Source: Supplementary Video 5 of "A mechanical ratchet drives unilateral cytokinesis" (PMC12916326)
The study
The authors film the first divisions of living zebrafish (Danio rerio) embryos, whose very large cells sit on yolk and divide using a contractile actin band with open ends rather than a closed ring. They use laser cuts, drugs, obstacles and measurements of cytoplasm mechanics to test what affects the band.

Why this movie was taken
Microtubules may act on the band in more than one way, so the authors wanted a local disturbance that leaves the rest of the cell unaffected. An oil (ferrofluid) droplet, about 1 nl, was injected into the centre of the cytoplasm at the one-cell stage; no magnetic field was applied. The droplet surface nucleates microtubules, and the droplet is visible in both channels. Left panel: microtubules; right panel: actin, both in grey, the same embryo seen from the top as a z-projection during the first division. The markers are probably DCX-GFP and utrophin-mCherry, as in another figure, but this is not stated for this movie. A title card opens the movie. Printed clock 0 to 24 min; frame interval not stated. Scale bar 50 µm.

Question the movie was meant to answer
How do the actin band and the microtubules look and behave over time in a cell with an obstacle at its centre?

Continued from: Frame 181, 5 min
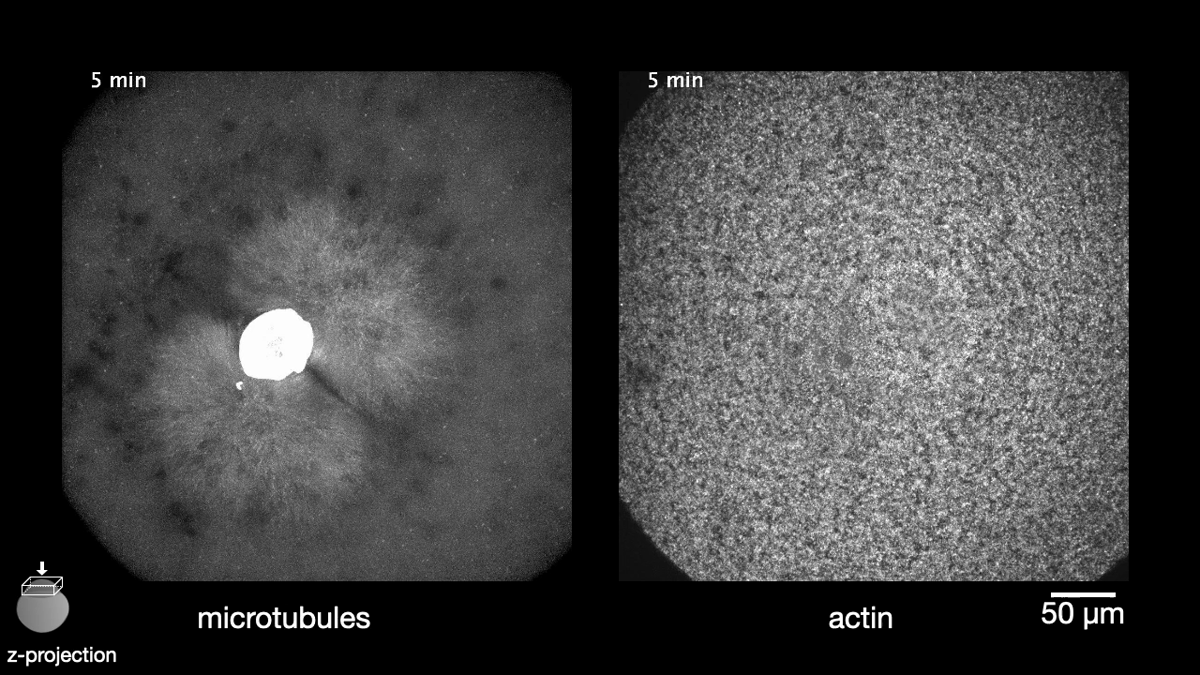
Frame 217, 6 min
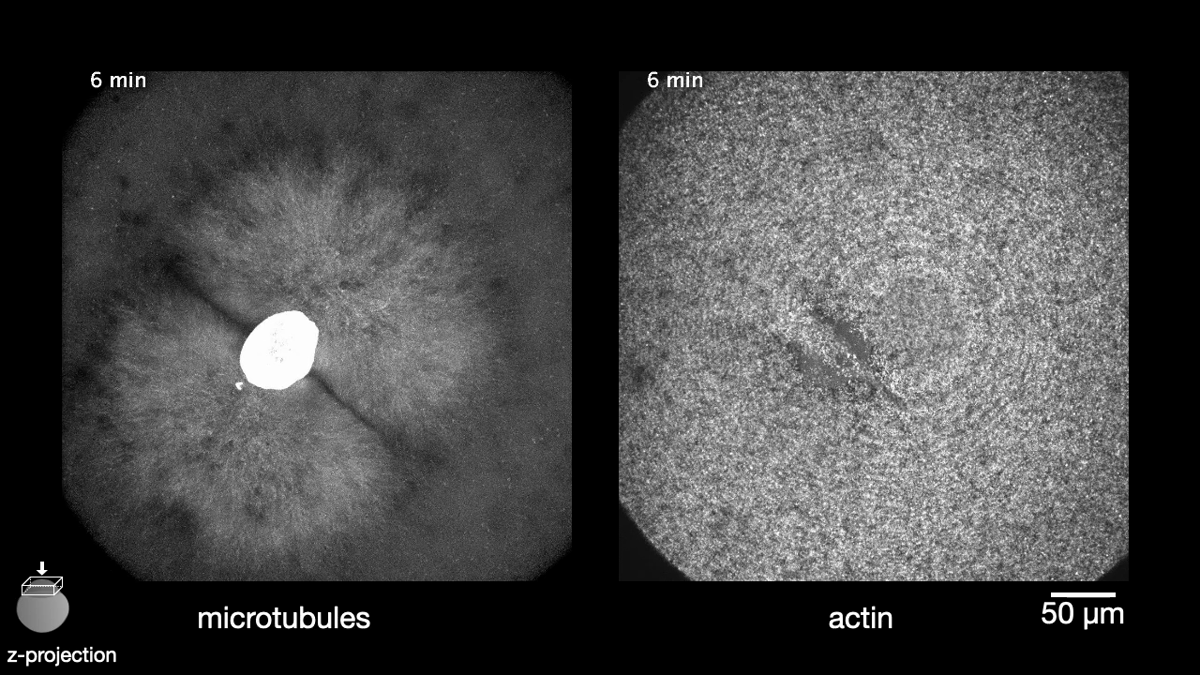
The cell is now building its cleavage apparatus: actin collects along the line set by the asters. A grainy actin-rich strip, about 100 µm long, has appeared above the droplet, collinear with the microtubule-poor seam on both sides of it. It emerges late in the interval, after the seam, consistent with signals such as RhoA activation at the seam recruiting cortical actin. So oil at the centre has not stopped the band from starting above it.

Cortical actin clears on both sides of the strip, exposing the smooth imprint of the oil beneath; it probably flows into the strip, although early folding of the surface may add to the dark zones. The faint concentric rings are probably optical, not actin structures.

The asters advance another 30 to 40 µm, narrowing the far-side gap into a seam and extending the other to about 100 µm. The two seams line up across the oil. This fits the starting position of the tufts: their midpoint lay about 20 µm from the oil's centre, but along the future furrow line rather than across it, so the displaced spindle still set a plane through the oil. The droplet elongates slightly across the seam, possibly pulled by asters or squeezed by early band tension.

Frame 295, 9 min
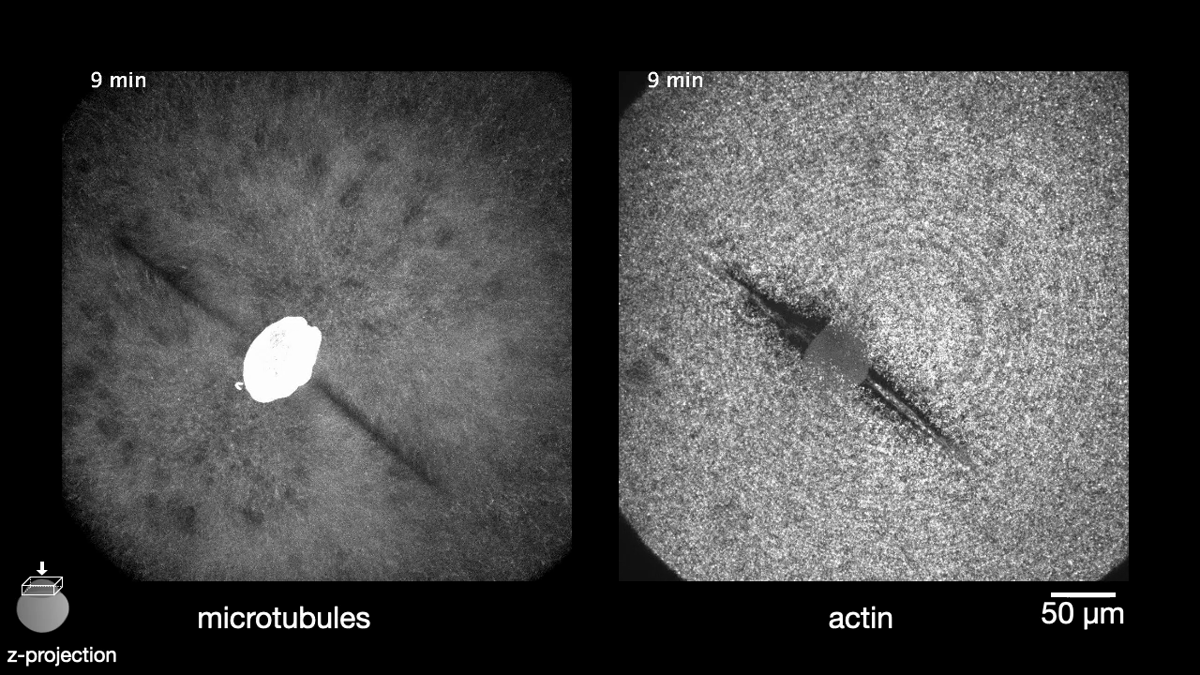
The cell is now running cleavage in two directions, and the actin band parts over the oil as it does so. Its span grows from about 110 to 240 µm, each end advancing roughly 20 to 25 µm per minute and trailing the tip of the microtubule seam by some 40 µm. That order supports the asters setting the path. The asters now fill the field, their fringes beyond view.

The broad strip above the droplet narrows and breaks at about 7 min: one arm's inner end draws back nearly 30 µm to the edge of the oil in about a minute, leaving only scattered grains, while the other arm starts at the opposite edge. The strip probably pulled itself apart as it contracted where the oil deprived it of cytoplasm beneath, though some of it could have slid under the oil. After this short withdrawal the arms do not keep retreating, and both go on extending, so a continuous band over the centre seems unnecessary for growth. Dark margins widen beside the arms, probably as surface actin is drawn in and the furrow folds below the imaged depth.

The oil is drawn out across the furrow, from about 1.3 to 1.5 times longer than wide. Aster growth on either side or squeezing by the furrow could do this.

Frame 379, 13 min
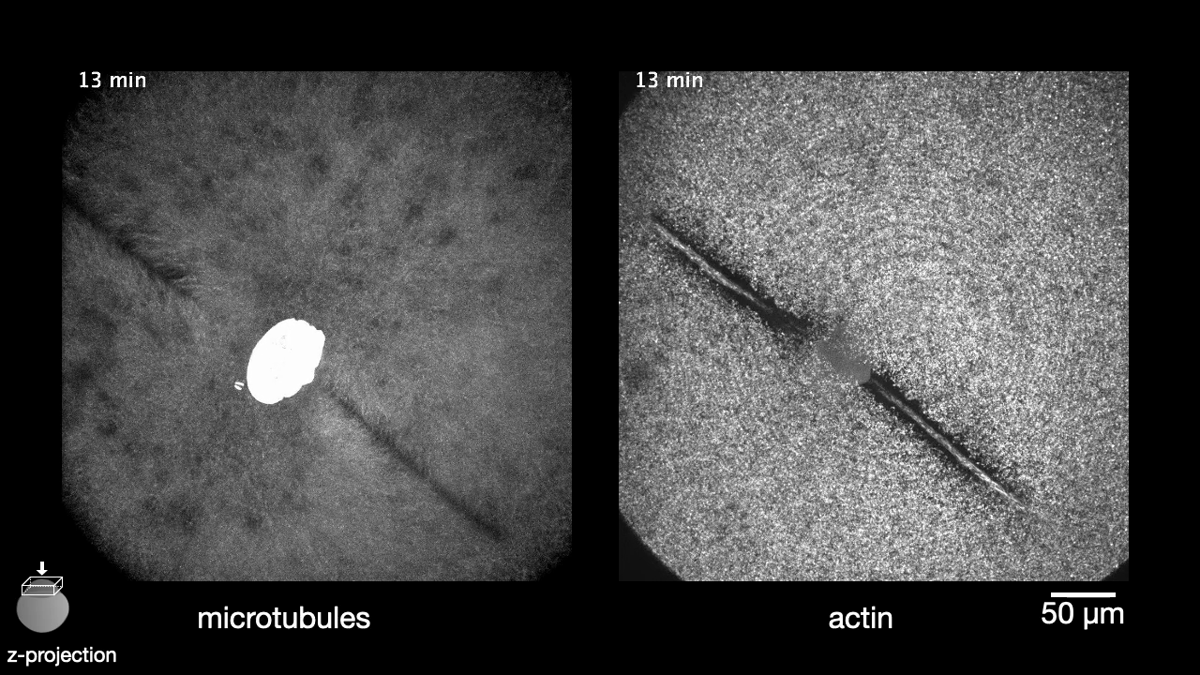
The cell is still extending cleavage outward, but somewhat more slowly: the actin band's span grows from about 240 to 365 µm, each end advancing roughly 18 µm per minute. The microtubule seam still leads, by about 40 µm at the visible tip; the other tip leaves the field. Each arm tightens into a straighter, brighter cord, consistent with actin bundling under tension. The texture near the oil hardly slides along the furrow, by no more than about 2 µm per minute, so these open inner ends are being held while asters fill the cytoplasm. A continuous band under the droplet remains possible, but none is visible.

Near the droplet, the cortex is changing differently. Grainy actin encroaches on the cleared zone, narrowing the exposed oil to a strip, probably because the furrow's lips draw together or cortex reassembles. On one side, microtubules refill the seam nearest the oil and splay into feather-like bundles. These are probably the furrow microtubule array, known from normal zebrafish cleavage (PMC2686166). The droplet keeps its stretched shape, so the furrow is not visibly cutting it.

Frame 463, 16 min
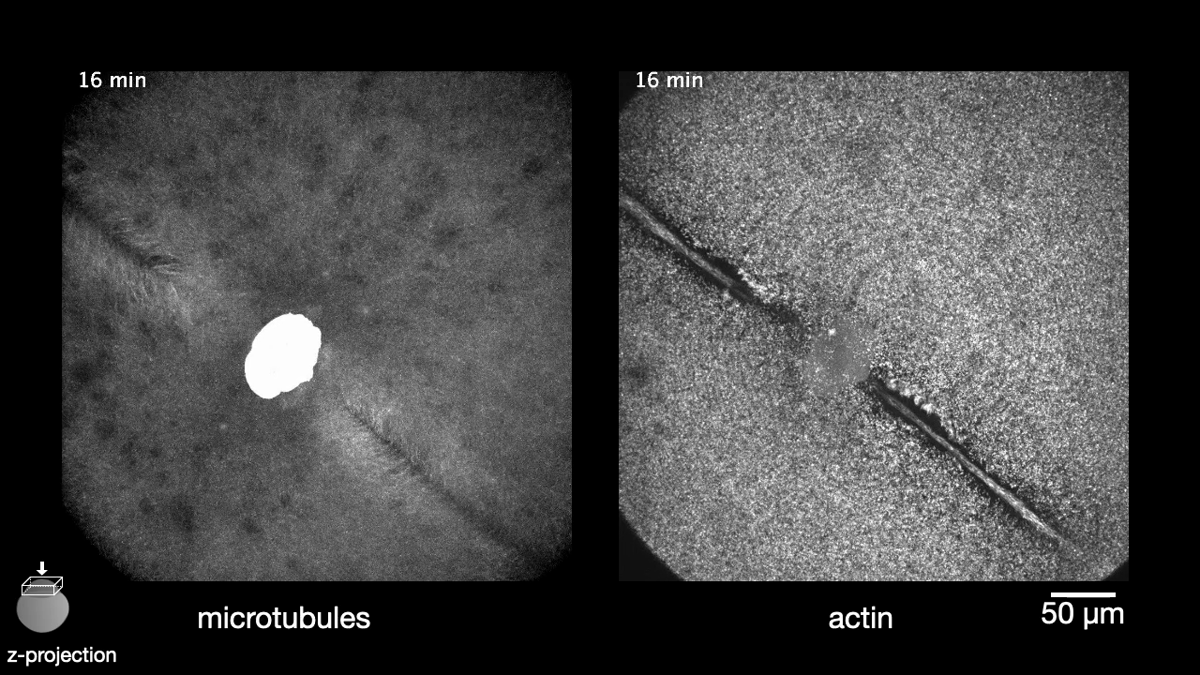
The cell keeps lengthening its actin band while the oldest part of the furrow, nearest the oil, begins to slide outward. The tip still in view advances about 40 µm, or 13 µm per minute, slower again than before; the other tip has left the field. Near the oil, band and feathered microtubules first drift away from it at about 2 to 3 µm per minute and then at 3 to 5, while texture about 200 µm out hardly moves outward. The arms stay straight, so the inner ends are still mostly held, probably by cortex and cytoplasm, but the hold is loosening or furrow material is being carried outward.

Feathered microtubules now line the seam on both sides of the droplet, supporting a furrow array that matures from the centre outward while the leading parts stay microtubule-poor. In undisturbed zebrafish embryos this array also tilts and moves toward the furrow's far ends as it matures (PMC2686166), so the drift need not be caused by the oil. From about 15 min, bright actin clumps gather on one lip of each arm near the oil, perhaps ruffles or early adhesive membrane.

The oil's smooth footprint, narrowed earlier, widens again and carries only sparse actin, probably because the cortex above it thins. The small satellite disappears, through fusion or by leaving the imaged depth.

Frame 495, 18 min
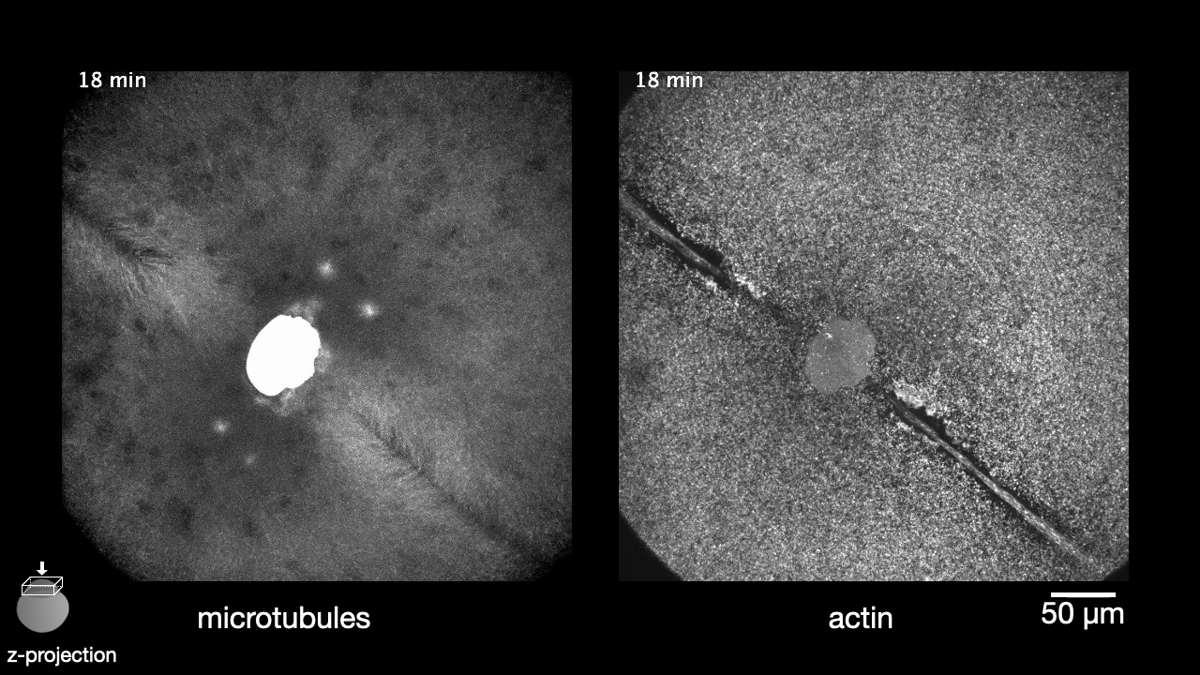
The embryo is probably entering its next mitosis while the first cleavage is unfinished. Paired microtubule foci brighten on both sides of the droplet, about 47 µm apart in one daughter half and 34 µm in the other, probably duplicated centrosomes nucleating more microtubules. Both pairs lie roughly parallel to the furrow, predicting a second cleavage at right angles to the first, as is usual in zebrafish. The central cytoplasm loses its aster microtubules, while the feathered furrow array persists farther out. Ragged microtubules also sprout from the oil, suggesting that it responds to the same cell-cycle cue. Cortical actin dims around the oil at the same time.

The open inner ends of the band now draw back from the oil faster. Near it, actin and feathered microtubules move outward together at about 5 to 9 µm per minute, and the longer visible arm's inner end shifts by about 25 µm, while texture about 200 µm out moves only about 1 µm per minute. The arm's inner part is therefore shortening, as a contractile cord would if the cytoplasm holding its free end softened; normal outward movement of furrow material could contribute. The stretched oil also starts to round up, from about 1.4 to 1.3 times longer than wide, suggesting that aster-dependent forces on it are relaxing.

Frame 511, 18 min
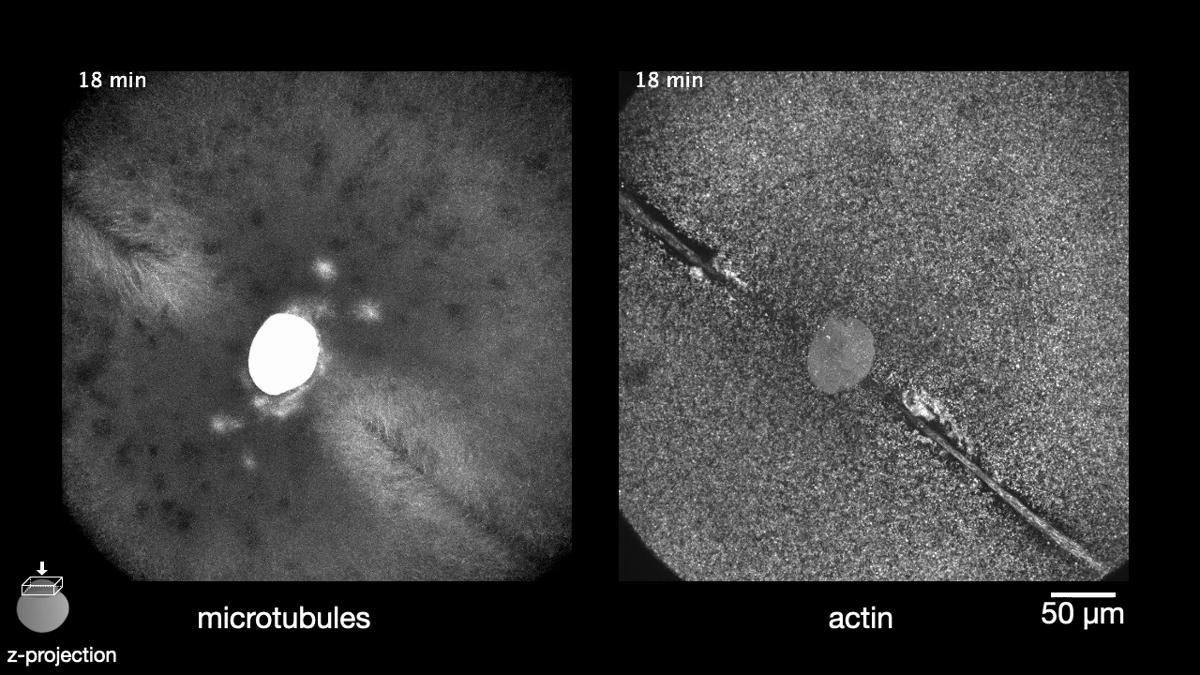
The cell moves further into mitosis within the same clock minute, taking apart the first division's asters while new microtubule-organizing centres grow. The foci on either side of the droplet broaden from points into fuzzy tufts, as expected if centrosomes are nucleating more microtubules. Their spacing increases by only about 3 to 4 µm, so there is still no clear spindle. The oil's tufts also thicken, mainly on its lower flank, which supports a shared cell-cycle cue.

Meanwhile mitosis spreads outward as a front. Actin grain dims in sequence with distance from the oil, the step travelling at roughly 60 to 70 µm per minute, and aster microtubules vanish on a similar front. An abrupt, travelling step is not what bleaching would give; mitotic kinase activity, probably Cdk1, spreading from the centre is more likely. The furrow arrays resist longer and stand out as feathery islands.

As the front passes, the band's inner ends keep drawing back. Actin and feathered microtubules near the oil move outward at about 7 to 12 µm per minute, faster than parts farther out, so the arms stay straight but shorten from within. Bright actin clumps beside the band travel with it, and now also line the opposite lip of one arm, while the dark gap beside the other narrows, probably as the furrow lips approach. The oil keeps rounding. Together these suggest that losing the asters releases the band's free ends.

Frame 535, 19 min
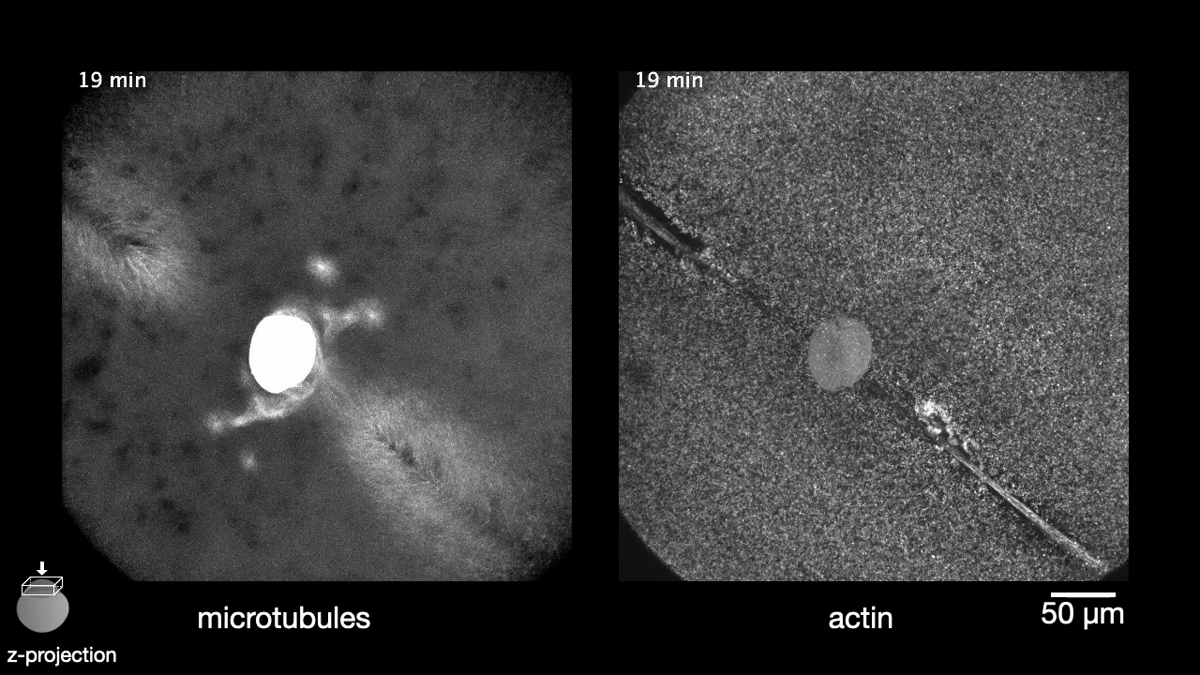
The embryo is going deeper into mitosis, and its centrosomes and the oil now seem to share microtubule structures. In each daughter half, one focus of the pair has become joined to the droplet by a bright strand, while its partner stays a separate tuft. Microtubules from the centrosome and the oil probably meet and are bundled by motors or crosslinkers, so the obstacle may bias the coming spindles. The paired foci separate only slightly, and no clear spindle lies between them.

Across the rest of the cytoplasm, the aster texture has largely gone. The feathered furrow arrays also shrink from their edges, most clearly on the arm that leaves the field, so they persist longer but are not exempt from mitotic disassembly.

With the asters gone, the retreat of the inner ends reaches about 10 to 14 µm per minute near the oil, in actin and in the feathered array alike, while parts about 200 µm out move only 2 to 3. The actin clumps ride outward with the end of the longer visible arm, and on the other arm the dark gap beside the band backs away by about 10 µm while its clumps thin out. The arms remain straight, and the motion is slow and continuous, as expected of a contracting cord dragged through soft cytoplasm, not of an elastic snap. The oil has nearly lost its stretch across the furrow.

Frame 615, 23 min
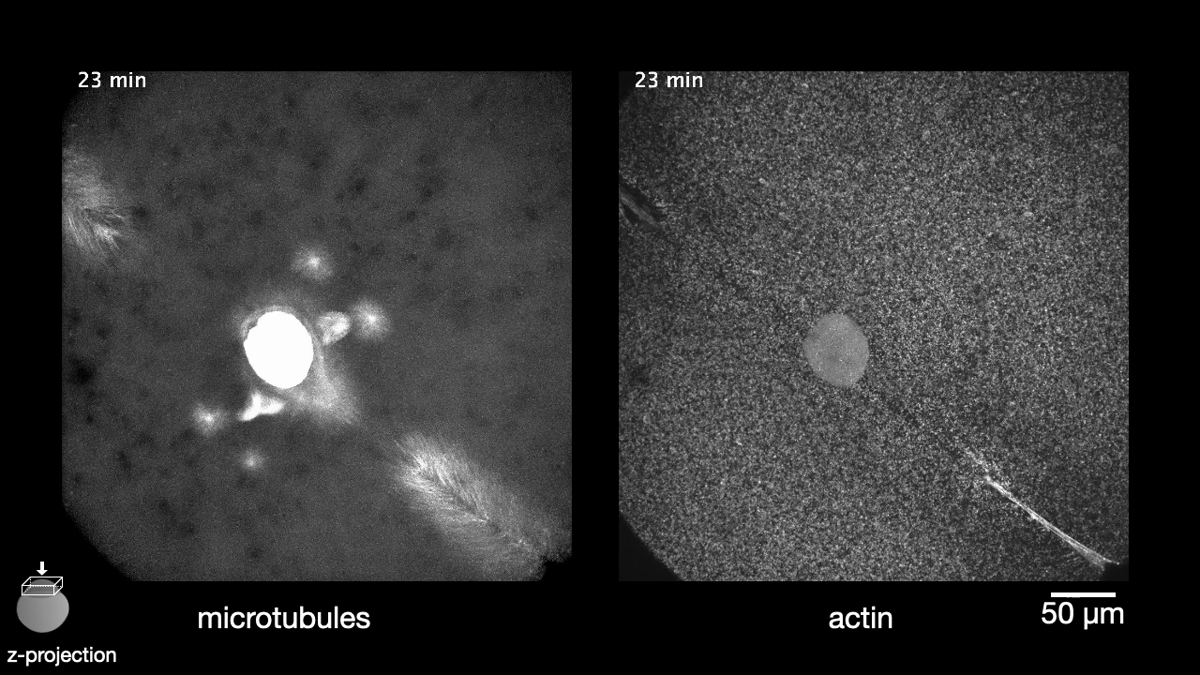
The embryo is now deep in its second mitosis, but neither daughter half has a normal bipolar spindle. All four centrosomes become compact asters with short rays, the form expected when high Cdk1 activity shortens microtubules. The paired centrosomes separate slowly, by roughly 7 to 10 µm. The bright strands shorten into dense wedges or bodies beside one centrosome of each pair, and they largely pull free of the oil. I called these strands bridges to the droplet, but they are more likely spindle microtubules around chromosomes, perhaps displaced by the oil; chromosomes are not labelled. A ragged fan on the droplet's furrow side persists, probably nucleated by its surface.

Both arms of the first furrow keep retreating from the centre. On the longer visible arm, the inner actin end with its clumps and the inner edge of the feathered array travel outward about 40 to 50 µm, at 10 to 14 µm per minute, leaving only a faint line behind; local disassembly and closure of the furrow may add to this. The arm's outer end stays about 260 µm from the oil, where a dark notch opens by about 22 min, probably the furrow indenting the cell's margin. The arm is therefore shortening toward an outer end that holds, and its array is drawn into a shorter, brighter feather. The oil becomes nearly round by about 20 min, in keeping with the loss of aster forces.

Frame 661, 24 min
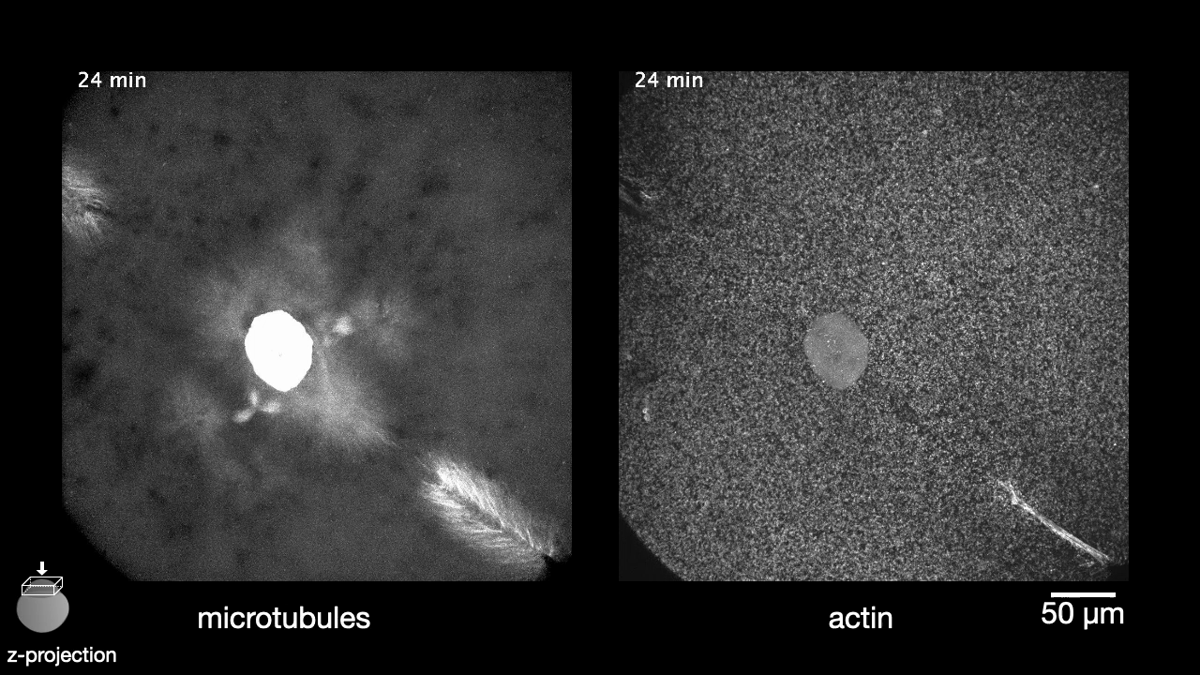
The embryo is now probably leaving its second mitosis, because its microtubules switch from short to long. The four compact centrosomal asters loosen into pale clouds roughly twice as wide, as seen after the first division and as expected when Cdk1 activity falls. The oil responds at the same time: its fan advances about 30 µm along the old furrow and a haze spreads from its far side, which strengthens the case for a shared cell-cycle cue. The putative spindle bodies shrink to small, bent remnants without having formed clear bipolar spindles, so chromosome segregation may be disturbed, though it cannot be seen here. The oil also lengthens again, now roughly along the old furrow, as microtubules regrow around it.

The retreat of the first furrow's band has not yet stopped. On the longer visible arm, the inner ends of the feathered array and actin cord move outward another 20 to 30 µm, still near 12 µm per minute, while the outer end stays at the notched margin; only about 85 µm of cord remains between them, under a shorter, brighter array. The other arm has almost left view. New asters are still too small to reach either arm, so the movie ends before showing whether they can hold the ends again. Overall, the band parted over the oil, its open ends held and extended while asters filled the cell, and they drew back when the asters were lost.

